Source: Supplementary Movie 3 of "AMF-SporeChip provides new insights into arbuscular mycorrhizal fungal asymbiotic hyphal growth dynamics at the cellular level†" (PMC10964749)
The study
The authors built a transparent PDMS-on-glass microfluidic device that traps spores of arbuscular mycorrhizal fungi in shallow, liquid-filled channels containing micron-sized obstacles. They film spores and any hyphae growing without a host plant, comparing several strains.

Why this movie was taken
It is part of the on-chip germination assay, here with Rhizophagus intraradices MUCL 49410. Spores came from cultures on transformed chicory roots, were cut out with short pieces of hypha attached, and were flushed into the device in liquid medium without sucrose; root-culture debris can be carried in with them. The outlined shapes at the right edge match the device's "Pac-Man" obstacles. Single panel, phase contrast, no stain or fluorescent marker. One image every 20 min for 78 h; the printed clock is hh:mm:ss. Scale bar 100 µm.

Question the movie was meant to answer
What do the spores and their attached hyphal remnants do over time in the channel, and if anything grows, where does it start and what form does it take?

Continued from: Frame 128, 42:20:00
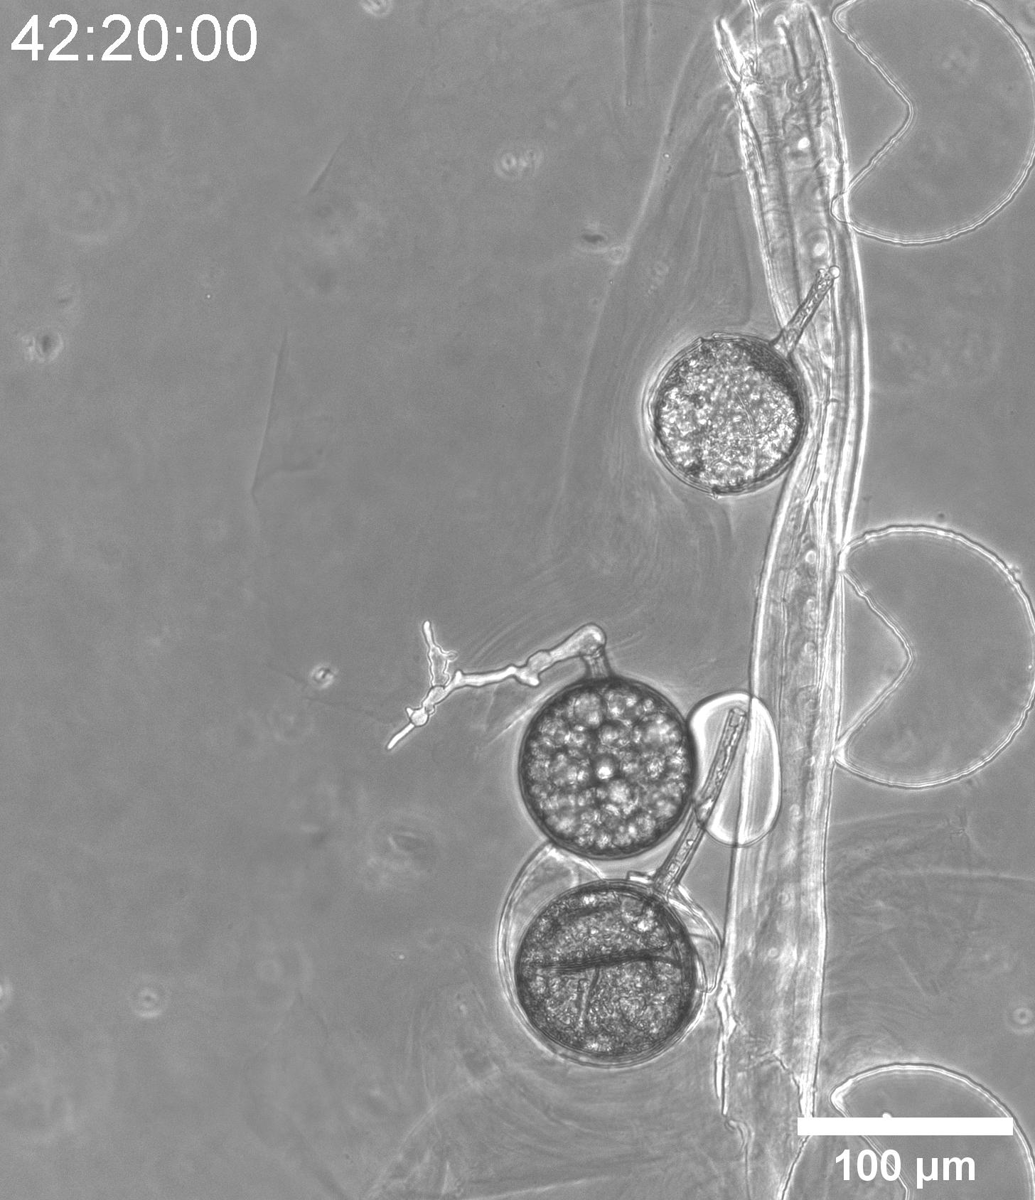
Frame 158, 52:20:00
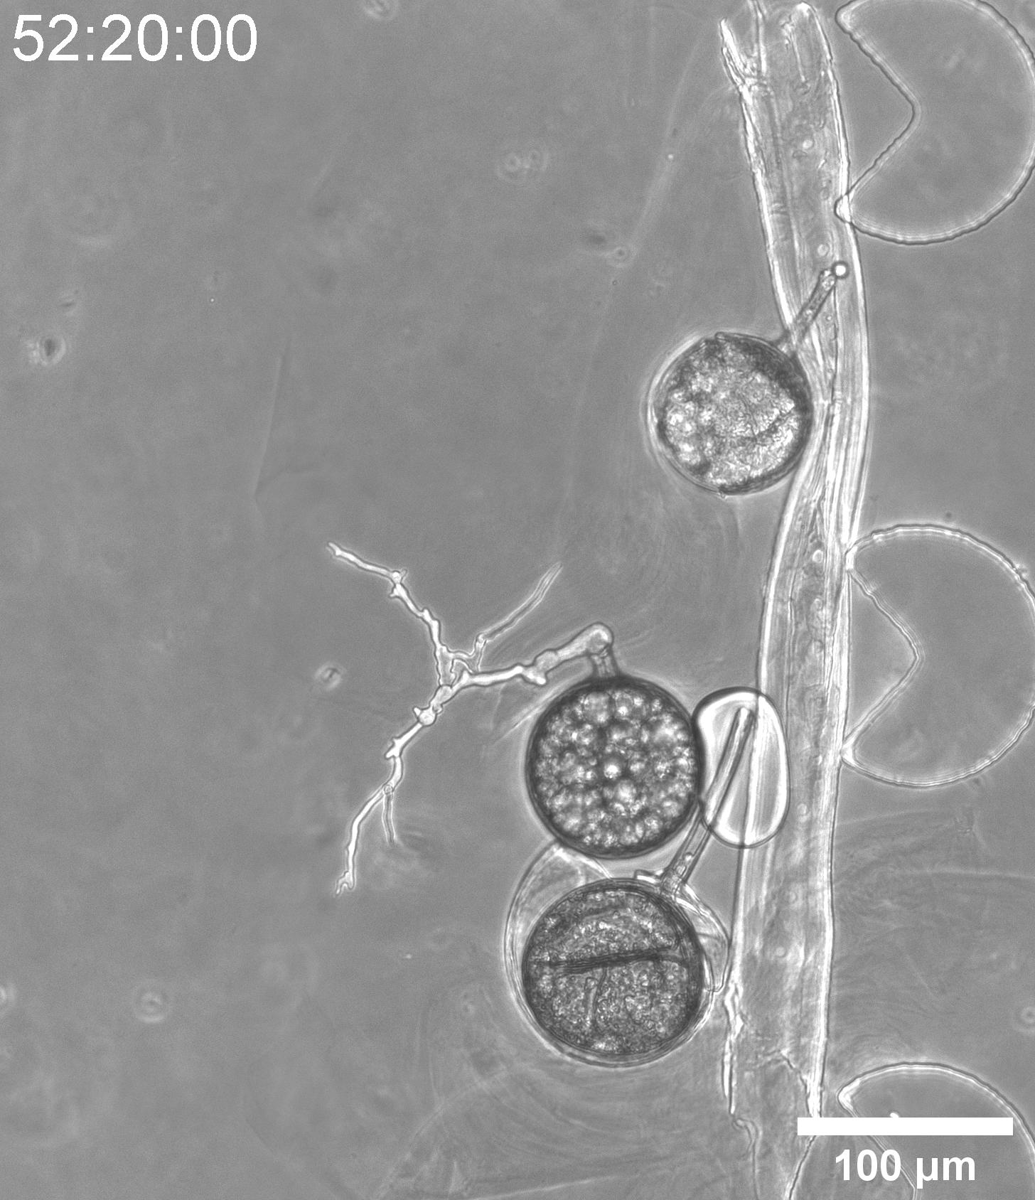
The middle spore's germ tube becomes a small branched mycelium through tip growth plus new branching. Its two existing arms gain roughly 65 and 75 µm, averaging 6 to 8 µm per hour. The short lobe on the first side branch also develops: it creeps and branches until about 49 h, then sends out a third, straighter hypha at roughly 12 µm per hour. The third hypha is thus a daughter of that branch, woken after hours of near rest.

The lower arm sprouts a branch from about 49 h, clear by 50 h 20 min, roughly 45 µm behind an apex that is slowing. This echoes the earlier stalls and probably redirects wall-building vesicles to a new tip. Still-abundant globules in the spore show that this exploration costs little visible reserve.

The lowest spore's outer stalk loses its granular contents between about 46 and 48 h, leaving a clear distal part behind a cross-line, and the bright body inside the spore vanishes by 49 h 20 min. The cross-line is not a fixed wall: it drifts outward by about 10 µm until 52 h, then jumps back toward the spore. A moving fluid boundary, perhaps liquid entering the cut end as contents retreat or leak, fits better than a septum. The uppermost spore's bead and patchy interior return with a focus shift, without germination.

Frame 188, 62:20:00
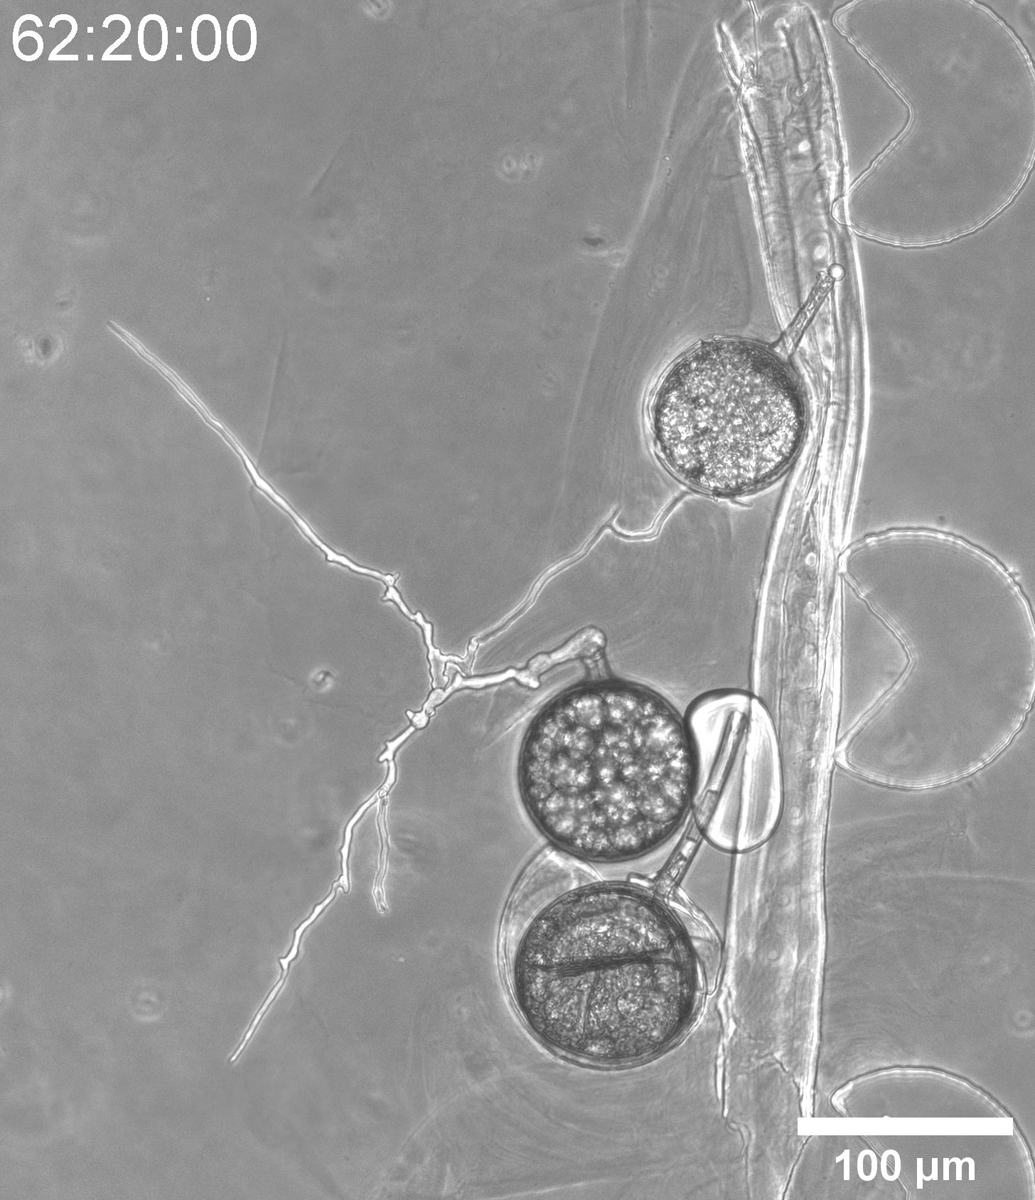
The middle spore's young mycelium shifts from lumpy stop-and-go growth toward sustained tip extension, adding more than 350 µm of hypha in 10 h. The arm farthest from the debris gains about 145 µm, near 15 µm per hour, the longest fast run so far, and becomes straighter and smoother. Its apical wall-building machinery has probably stabilized. The opposite arm creeps from about 55 h 40 min to 59 h, leaves a small swelling, then restarts and accelerates; its side branch gains roughly 30 µm and shows no further advance after about 57 h. The fungus thus appears to favour some tips, although the spore's globules remain abundant.

The third hypha forks and hooks at 55–57 h, leaving a short spur, reaches the uppermost spore's edge by about 59 h, and reappears on the debris side of that edge at about 62 h. It therefore passes along, over or under the spore's margin rather than ending there; touch is possible, but fusion or attraction is not shown. That spore's texture still alternates with focus.

The lowest spore's stalk keeps its clear outer part, but the cross-line shifts back and forth by 10 µm or more up to about 58 h before settling, and a bright plug of contents nearer the spore also moves. Both argue for a fluid boundary rather than a septum. Neither this spore nor the uppermost has visibly germinated.

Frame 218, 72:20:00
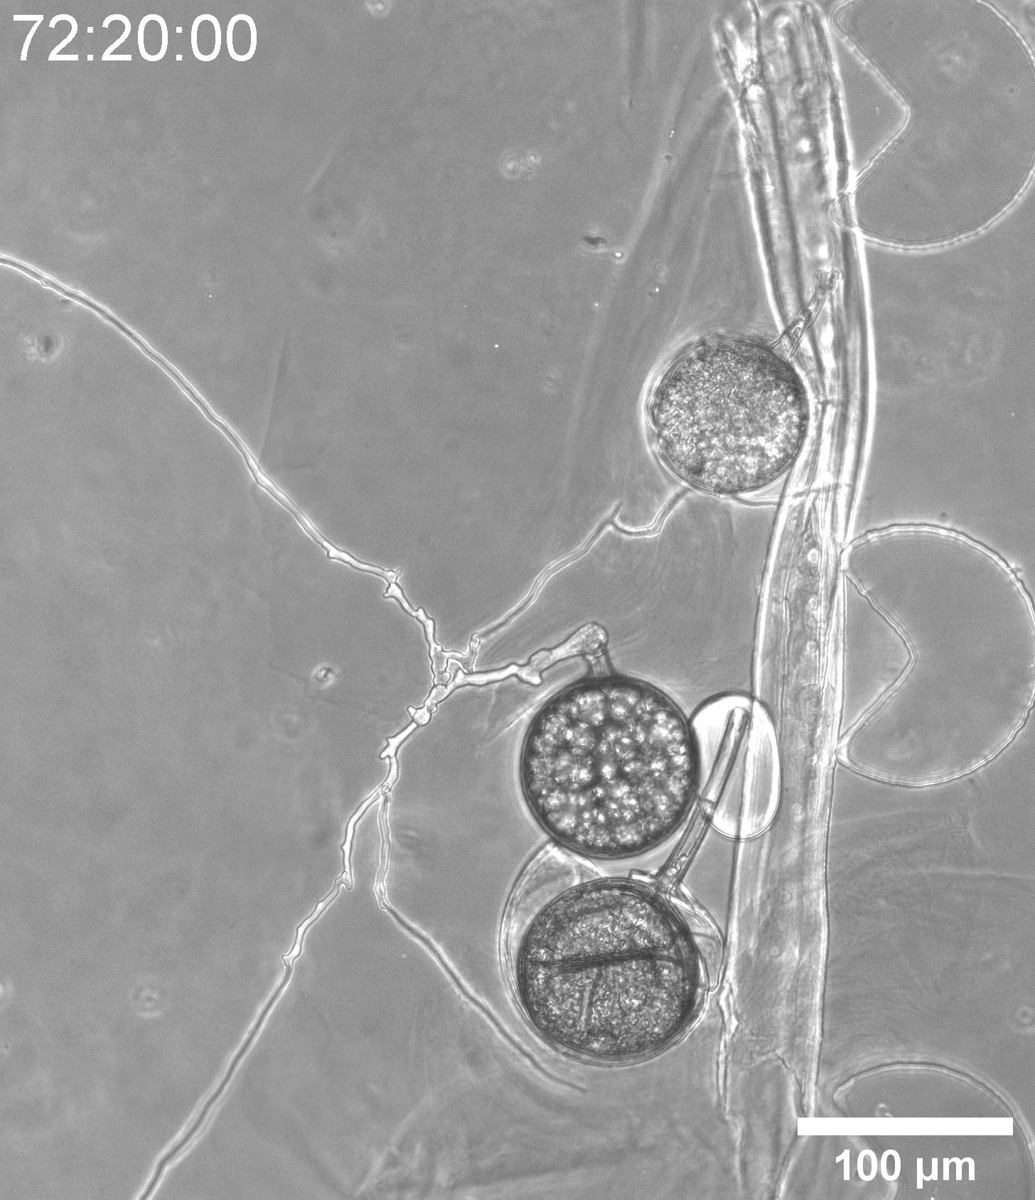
The middle spore's mycelium now explores outward by nearly continuous tip growth, adding at least 300 µm of visible hypha. The lower arm runs at about 17 µm per hour and leaves the field by about 67 h. The arm farthest from the debris pauses until 64 h, then resumes, reaches nearly 20 µm per hour and exits soon after. Smooth, even-width walls suggest that wall delivery now stays focused at each apex.

The side branch restarts after more than eight hours of rest: after about 65 h 40 min it turns and extends about 125 µm past the lowest spore. Arrested tips thus remain competent, perhaps a reserve for redirecting growth.

The third hypha crosses the root debris, reaching its far margin by about 66 h, and then shows little further advance. It has left the uppermost spore behind without any visible change in that spore, so nothing suggests fusion.

The middle spore's globules remain abundant; the other spores show no clear germination. In the lowest spore's stalk, bright plugs of contents extend outward until about 71 h and then draw back, and the cross-line shifts about 6 µm toward the spore at the same time, as a column of fluid would.

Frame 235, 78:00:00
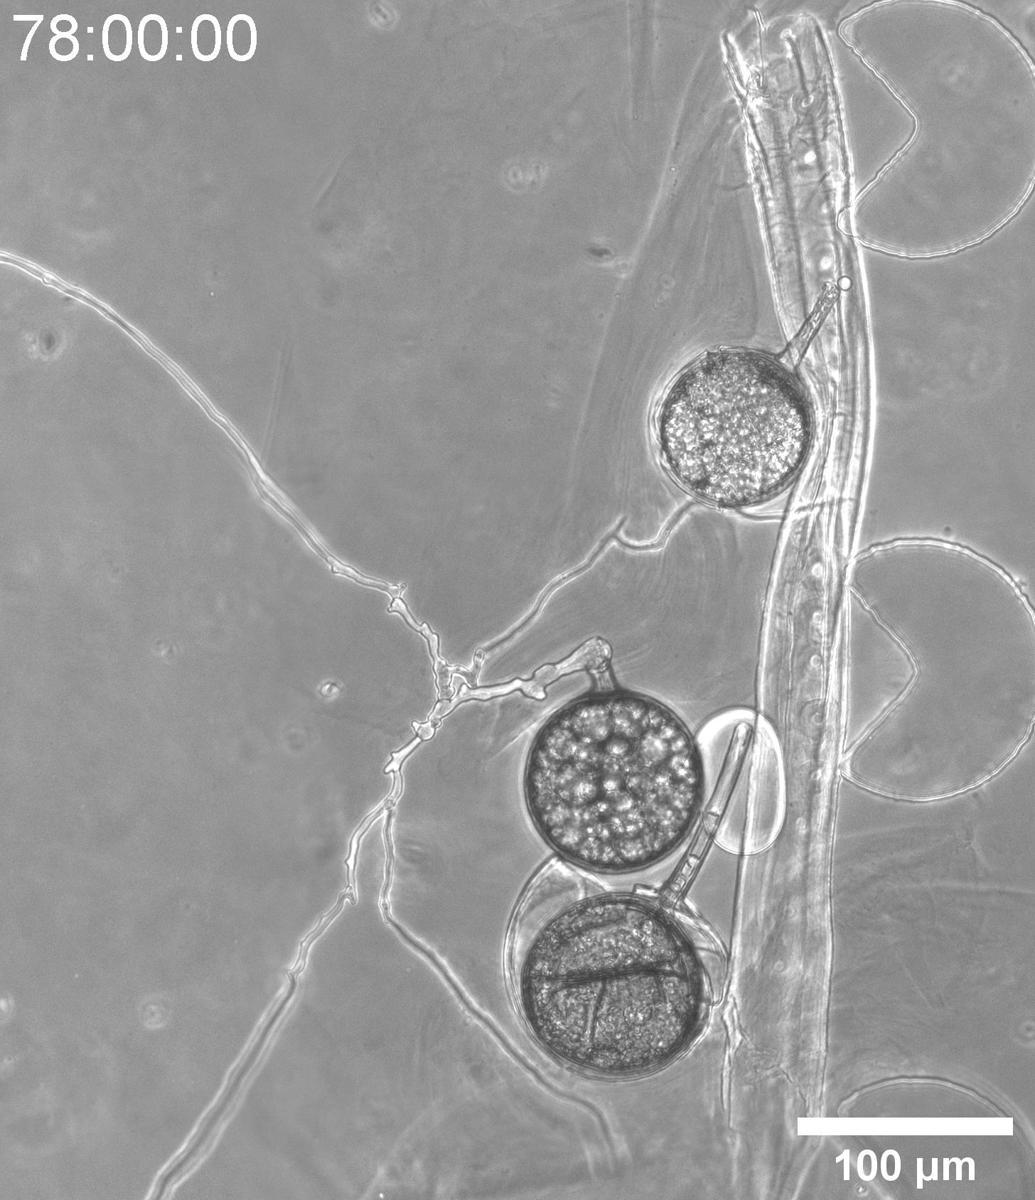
The middle spore's mycelium has become a spreading network, but most of its visible growth is now in one tip. The side branch running past the lowest spore turns sharply away from that spore at about 73 h and gains roughly 30 µm by about 75 h, near 10 µm per hour; after that no further advance can be seen. Its apex is still reorienting its wall-building machinery, perhaps after touching a channel surface or the filmy debris there. Its end fades out of focus, so it may have stopped or may be growing on at another depth. The two long hyphae keep their courses, but their tips are outside the field. The third shows no clear advance beyond the root debris; it may be arrested or hidden.

The middle spore's globules and diameter are unchanged, so its reserves are not visibly exhausted, although phase contrast cannot measure lipid use. The lowest spore's stalk keeps its clear outer part, but the cross-line and the plug nearer the spore still shift by a few µm, so they behave as fluid boundaries; the spore itself keeps its size and granular contents. The uppermost spore's bead reappears with sharper focus but does not elongate. By 78 h, only one of three spores has visibly germinated, through its old stalk.

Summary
Three *Rhizophagus* spores lie without a host or sucrose, so growth must rely mainly on reserves. Only the middle spore visibly germinates. The rounded end of its old subtending hypha swells slowly from the start, from about 10 to 12.5 µm in 8 h, bulges to one side from about 8 h 20 min and forms a germ tube that reaches about 35 µm by 18 h. The tube stalls, forks by about 26 h and continues as a thinner hypha. Repeated stalls and side buds then build a branched base from about 34 to 52 h, probably because wall delivery loses focus at one apex and resumes at another. Between about 54 and 59 h, smooth tip extension takes over, at up to 20 µm per hour, and two hyphae leave the field. A paused side branch restarts after 65 h 40 min. By 78 h roughly 1.1 mm of hypha is visible, yet the spore keeps its size and globules. The uppermost and lowest spores never germinate.

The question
The movie answers this clearly for one spore and partly for the rest. New growth starts at the rounded end of the middle spore's short stalk, not through its spore wall (0 h against 22 h). It begins as a swelling, then a thick, bent germ tube, becomes a thinner, lumpy hypha by 32 h 20 min, and a branched system with long, straighter hyphae by 62 h 20 min and 78 h. The other two stalks produce no hypha. The uppermost carries a bead that is present from time zero and never elongates; the lowest one's outer contents clear at 46 to 48 h. The movie cannot tell whether those spores are dormant or dead, what happens beyond the field, or how often germination occurs in this strain.

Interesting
First, germination moves from stalling, budding growth to fast extension. In another of the paper's movies, what appears to be a *R. irregularis* spore sends out one unbranched hypha from its stalk, so this start may belong to the strain or to this spore. The apex may need time to stabilize its wall-delivery machinery, or early tips may be disturbed by channel surfaces. I am confident of the pattern, not the cause. Imaging membrane-dye-labelled vesicles in shallow and deep channels would help separate these.

Second, the side branch pauses for more than eight hours, then resumes after its parent arm has advanced. Paused tips may be a reserve controlled by cytoplasmic supply. The pause and restart are clear; competition is a guess. Laser-severing the leading arm should hasten restart if tips compete.

Third, the lowest spore's outer stalk clears and a cross-line appears by 48 h, but the line then wanders by 10 µm or more and sometimes jumps between frames. A septum would stay put, so this is more likely a fluid boundary, perhaps liquid from the oval body around the stalk's cut end entering as contents retreat or leak. I am sure of the clearing and the movement, not of what drives them or of what the two fluids are. The spore keeps its size and granular contents, unlike spores that abruptly clear in another of the paper's movies. A wall stain, a lipid dye and a viability dye would test this.

